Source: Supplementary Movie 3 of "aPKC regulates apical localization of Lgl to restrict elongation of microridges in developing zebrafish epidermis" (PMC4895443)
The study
The authors ask how microridges, short but laterally long actin protrusions on the apical surface of epithelial cells, are formed in the periderm (outermost epidermal layer) of zebrafish embryos, and whether the cell polarity regulators aPKC and Lgl play a part. They compare normal embryos with embryos in which these regulators are altered.

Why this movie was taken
It is the wild-type recording for 27-30 hours post fertilization (hpf); other movies cover an earlier period and aPKC-deficient embryos. The figure legend indicates that the wild-type embryos at this stage are siblings of has/apkc mutants. Live, anaesthetised embryo, confocal imaging of peridermal cells. LifeAct-TagRFP, expressed in clones from an injected plasmid, labels F-actin (shown in white); cells outside the clones are unlabelled. Single panel, one frame per 12 min, 15 frames. No clock or scale bar is printed. The yellow box appears to mark the area enlarged in the next movie.

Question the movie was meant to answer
Do the number, shape, length and arrangement of microridges in wild-type peridermal cells change over this period, and if so, how?

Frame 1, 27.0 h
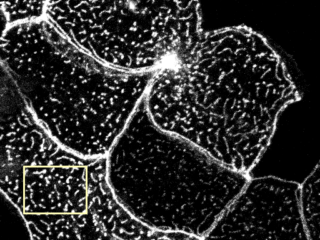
The periderm is a one-cell-thick sheet of flat polygonal cells covering the embryo, sealed at its edges by junctions lined with cortical actin. Each cell also builds actin protrusions on its free apical face. In other work on zebrafish skin, microridges form when short actin pegs, which need Arp2/3, coalesce [PMC7535935], and mature ridges are thought to help hold mucus on the skin. aPKC and Lgl, which oppose each other in setting apical and basolateral identity, could limit this apical assembly; this wild-type recording provides the reference for how far it normally proceeds.

At 27 h the apical actin is mostly at an early stage, and neighbouring cells are not in step. The cell left of centre carries mainly separate puncta, probably pegs seen end-on, while the large cell at the clone's outer edge already has many short, curved, variously oriented ridges. In several cells the longer ridges lie near the border, some parallel to it. LifeAct marks strong junctional belts, doubled in places, probably one belt per neighbour. The fainter cells probably carry less reporter, so brightness cannot rank their actin content. The intense actin focus where cell corners meet is unexplained. A late division furrow is one possibility: in another wild-type recording of the study a dividing periderm cell forms a similar starburst at its furrow. A contracting or extruding cell is another.

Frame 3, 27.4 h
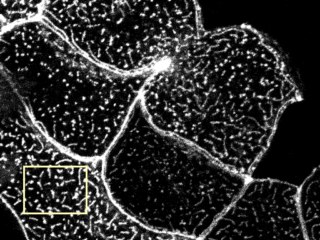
The periderm cells are remodelling their apical actin quickly, with little net progress towards longer ridges so far. In the cell at the clone's outer edge, the ridge pattern is largely redrawn between successive 12-minute frames: some longer, curved ridges now lie near its outer and lower borders, while puncta still fill much of its middle. Single ridges mostly cannot be followed, so pegs and ridges are probably joining, splitting and turning over faster than the sampling; fusion itself is not resolved. The cell left of centre remains mostly punctate, with a few short rods near its borders, so neighbours are still out of step.

The actin focus where cell corners meet goes from a broad mass with a diffuse halo to a smaller, elongated one, losing about two fifths of its bright area, while the junctions leading to it persist. This compaction fits actomyosin contraction, perhaps at a late division furrow, an extruding cell or a closing gap, but a change in focal plane could contribute.

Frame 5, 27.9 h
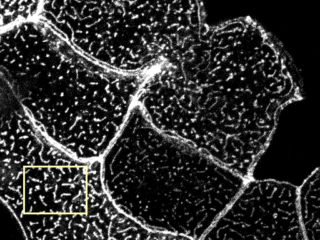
The cell left of centre is starting to catch up: it was mostly separate puncta, and by 27.9 h it has more short rods and a few longer, bent elements among the remaining pegs. This fits pegs joining into short ridges, although no join is seen directly. The cell at the clone's outer edge goes the other way. It still has curved ridges and a branched one near its lower border, but its pieces are on average about 15% shorter than at 27.0 h, so breakage has outpaced joining there.

The actin focus broadens at 27.6 h, then becomes frayed and elongated, which weakens the extrusion or gap-closure idea. It moves into the cell left of centre, whose corner it marks, in its largest step between 27.6 and 27.9 h. The vertex below it slides away in the same step, so the stretch of junction beyond that vertex shortens by nearly a tenth, and the short junction between focus and vertex by about as much, probably under actomyosin tension. I see no clear belt from the focus to the outer notch, so the upper and outer-edge "cells" may be one cell wrapped around this retracting corner, perhaps one whose division is unfinished, unless their border is out of focus.

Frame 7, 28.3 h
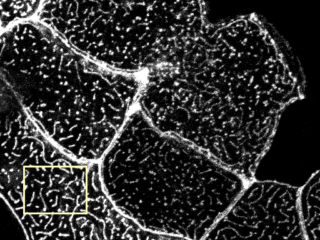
Ridge growth is now clearest in the boxed cell. At 27.9 h it carried mostly short rods and pegs, and these stayed short and bent at 28.1 h. By 28.3 h it has longer, winding ridges, including ones near its junctions and below the box, and its pieces are about 30% longer on average. They become only slightly fewer, while the total length of ridge in the cell rises by about a fifth. Joining end to end probably contributes, but the extra ridge suggests that actin is also being added, although no join is seen directly and the gain must still prove lasting. The cell at the lower clone edge also has longer ridges. The cell left of centre gains a long, thin element beside its upper junction, but its middle stays largely punctate.

The actin focus retracts and rounds into a compact knob, leaving wisps of actin where its tip had been. This supports the corner of the cell left of centre being pulled back, probably by actomyosin, out of the wrapped cell. Relative to neighbouring vertices the lower vertex barely moves, and the short junction above it shortens at most slightly, from the focus end.

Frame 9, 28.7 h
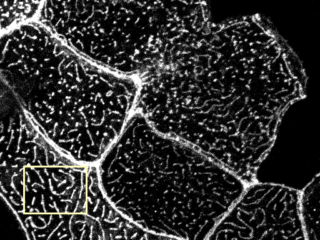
Ridge growth continues in the boxed cell, in a second step. At 28.5 h several winding elements inside the box have become straight, separate rods, but the cell keeps the average ridge length gained at 28.3 h, and a long ridge crossing the lower edge of the box persists. By 28.7 h the average rises again by nearly a fifth while the pieces become fewer and their total length stays the same. This is what end-to-end joining predicts, and several ridges now run side by side. The cell at the lower clone edge is less stable: its ridges shorten at 28.5 h, then lengthen by 28.7 h, so its gain is reversible. The wrapped outer cell now has long, wavy ridges across its middle, not just near its borders. The cell left of centre gains longer rods in its lower half but keeps pegs in its middle.

The actin knob shrinks to an ordinary-looking vertex with fine actin spikes facing the wrapped cell, so the corner's retraction is probably nearly complete. The short junction below it keeps about the same length.

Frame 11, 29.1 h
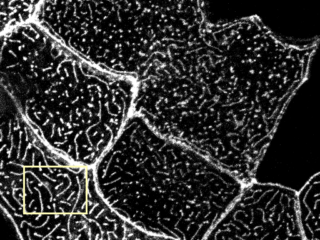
The strongest evidence yet for end-to-end joining comes from the cell left of centre. Near its lower junction, a hooked rod lengthens by 28.9 h, with its end pointing at a separate rod below. By 29.1 h the two lie in one long, winding ridge. Along its upper junction, pieces separate at 28.7 h form a continuous ridge by 28.9 h, still there at 29.1 h, so some joins last at least 12 minutes. Its middle remains rich in pegs.

The boxed cell gives a similar case: arcs that lie nearly end to end at 28.7 h form one sharply bent ridge by 28.9 h, which keeps its bend at 29.1 h although its upper arm is shorter. A long, smooth arc runs beside it. Progress is uneven: the wrapped cell's long, wavy central ridges have already broken into shorter pieces and pegs by 28.9 h, and the lower clone-edge cell's pattern is also more fragmented.

The wrapped cell's outer border straightens, then is drawn into a pointed corner by 29.1 h, probably through changing tension with unlabelled neighbours. The ridge breakage came before this sharp corner.

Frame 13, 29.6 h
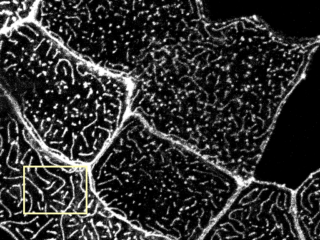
Ridges break and rejoin along nearly the same route, so a break need not mean disassembly. In the cell left of centre, the winding ridge I took as a join at 29.1 h splits by 29.4 h into an upper hooked piece and separate lower rods, then is continuous again by 29.6 h with almost the same bends. At 29.4 h LifeAct in the gap falls to background while the pieces beside it stay bright, so a merely dim bridge is less likely than a real gap. The pieces probably stay anchored in the apical cortex and reconnect across it.

In the boxed cell, the sharply bent ridge of 28.9 h has its upper arm back by 29.4 h, when it runs again from near the upper junction round the bend, and it is still there at 29.6 h. This bend has thus lasted about 40 minutes while one arm shortened and regrew. The lower clone-edge cell recovers longer, partly parallel ridges, and the wrapped cell regains a few thin, curved ones, though many pegs remain, even with its outer corner still drawn out.

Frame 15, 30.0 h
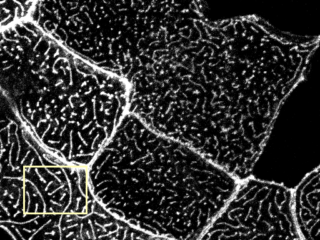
Ridges now appear to exchange partners. In the cell left of centre, the winding ridge keeps its upper segment, but by 30.0 h that segment's lower end seems to run into the hooked ridge beside the junction, while its former lower pieces lie as separate rods. This suggests that nearby free ends can join in more than one combination, although a thin overlap could mimic a connection. The arched ridge above and the one along the upper junction persist, so stable and labile ridges coexist in one cell.

In the boxed cell, the sharply bent ridge breaks at its bend by 29.8 h, with at most a dim bridge across the gap at 30.0 h, while the long, smooth arc beside it persists. The wrapped cell stays a dense mix of pegs and short, curved ridges.

Since 27.0 h the average ridge has about doubled in length in the boxed cell and gained about three quarters in the cell left of centre. In the boxed cell the pieces are a quarter fewer and total ridge length is half as great again, so joining and new assembly both seem to contribute. In the cell left of centre the number of pieces hardly changes, so added actin may matter more there.

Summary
The periderm cells keep rebuilding actin ridges on their free apical faces while their junctional actin belts persist. At 27.0 h most cells carry mainly pegs and short rods, although the wrapped outer cell already has many curved ridges. Most elements change within 12 minutes, but some long ridges last 40 minutes or more. The boxed cell lengthens its ridges in two main steps, by 28.3 h and by 28.7 h, without losing the first gain on average. The lower clone-edge cell gains, loses and regains length over the same period. The cell left of centre lags, then forms winding ridges by 29.1 h. There a ridge breaks at 29.4 h, is restored at 29.6 h and seems to change partner by 30.0 h. Bending, merging and breaking are also seen in older larvae imaged every 2 minutes [PMC4309568]. The wrapped cell's ridges shorten during the first hour, recover partly, with a brief set of long central ridges at 28.7 h, and end mixed. Meanwhile the corner of the cell left of centre retracts from the wrapped cell until about 28.7 h, probably through actomyosin tension, without visible extrusion.

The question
Largely answered for this clone. From 27.0 to 30.0 h the average ridge doubles in length in the boxed cell, and gains about 70% in the lower clone-edge cell and 75% in the cell left of centre; shape changes from dots and rods to winding or arched lines. In the boxed cell the pieces fall in number by a quarter while total ridge length rises by half, so pieces join and ridge is also added; neighbouring ridges more often run side by side. In the cell left of centre the number hardly changes. The dim central cell moves only from pegs to short rods, and the wrapped cell shows no net gain. Lengthening is thus real but uneven. Twelve-minute sampling leaves joins inferred, closing a gap also adds a little length, and one wild-type movie cannot show what aPKC or Lgl do.

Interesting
First, ridges break and re-form along nearly the same route, and may swap partners (29.1–30.0 h). The cortex may retain a track or anchored pieces; in other work periplakin forms continuous lines just before pegs coalesce, possibly as a template [PMC7535935]. I am fairly sure of the re-formation, less of the swap. Imaging every few seconds with periplakin and membrane markers would test it.

Second, in the cell left of centre long ridges are commoner near the junctions than in the middle at about 29.1–29.6 h. The lead is modest and not steady afterwards, so I hold it weakly, although earlier embryos also show ridges first at cell boundaries [PMC6704121]. Perturbing junctions locally would test it.

Third, the wrapped cell starts ahead and then falls back. It may be finishing, or failing, a division: its actin focus resembles the starburst at the furrow of a dividing wild-type cell in another recording of the study, and ridges re-form quickly during and after cytokinesis [PMC4309568]. Against a normal division, no belt appears between its halves, and its waist widens as the neighbour's corner leaves. Nuclear and membrane markers would decide. Tension from the reshaped border is a weaker explanation, because the ridges shorten well before the sharp corner of 29.1 h.

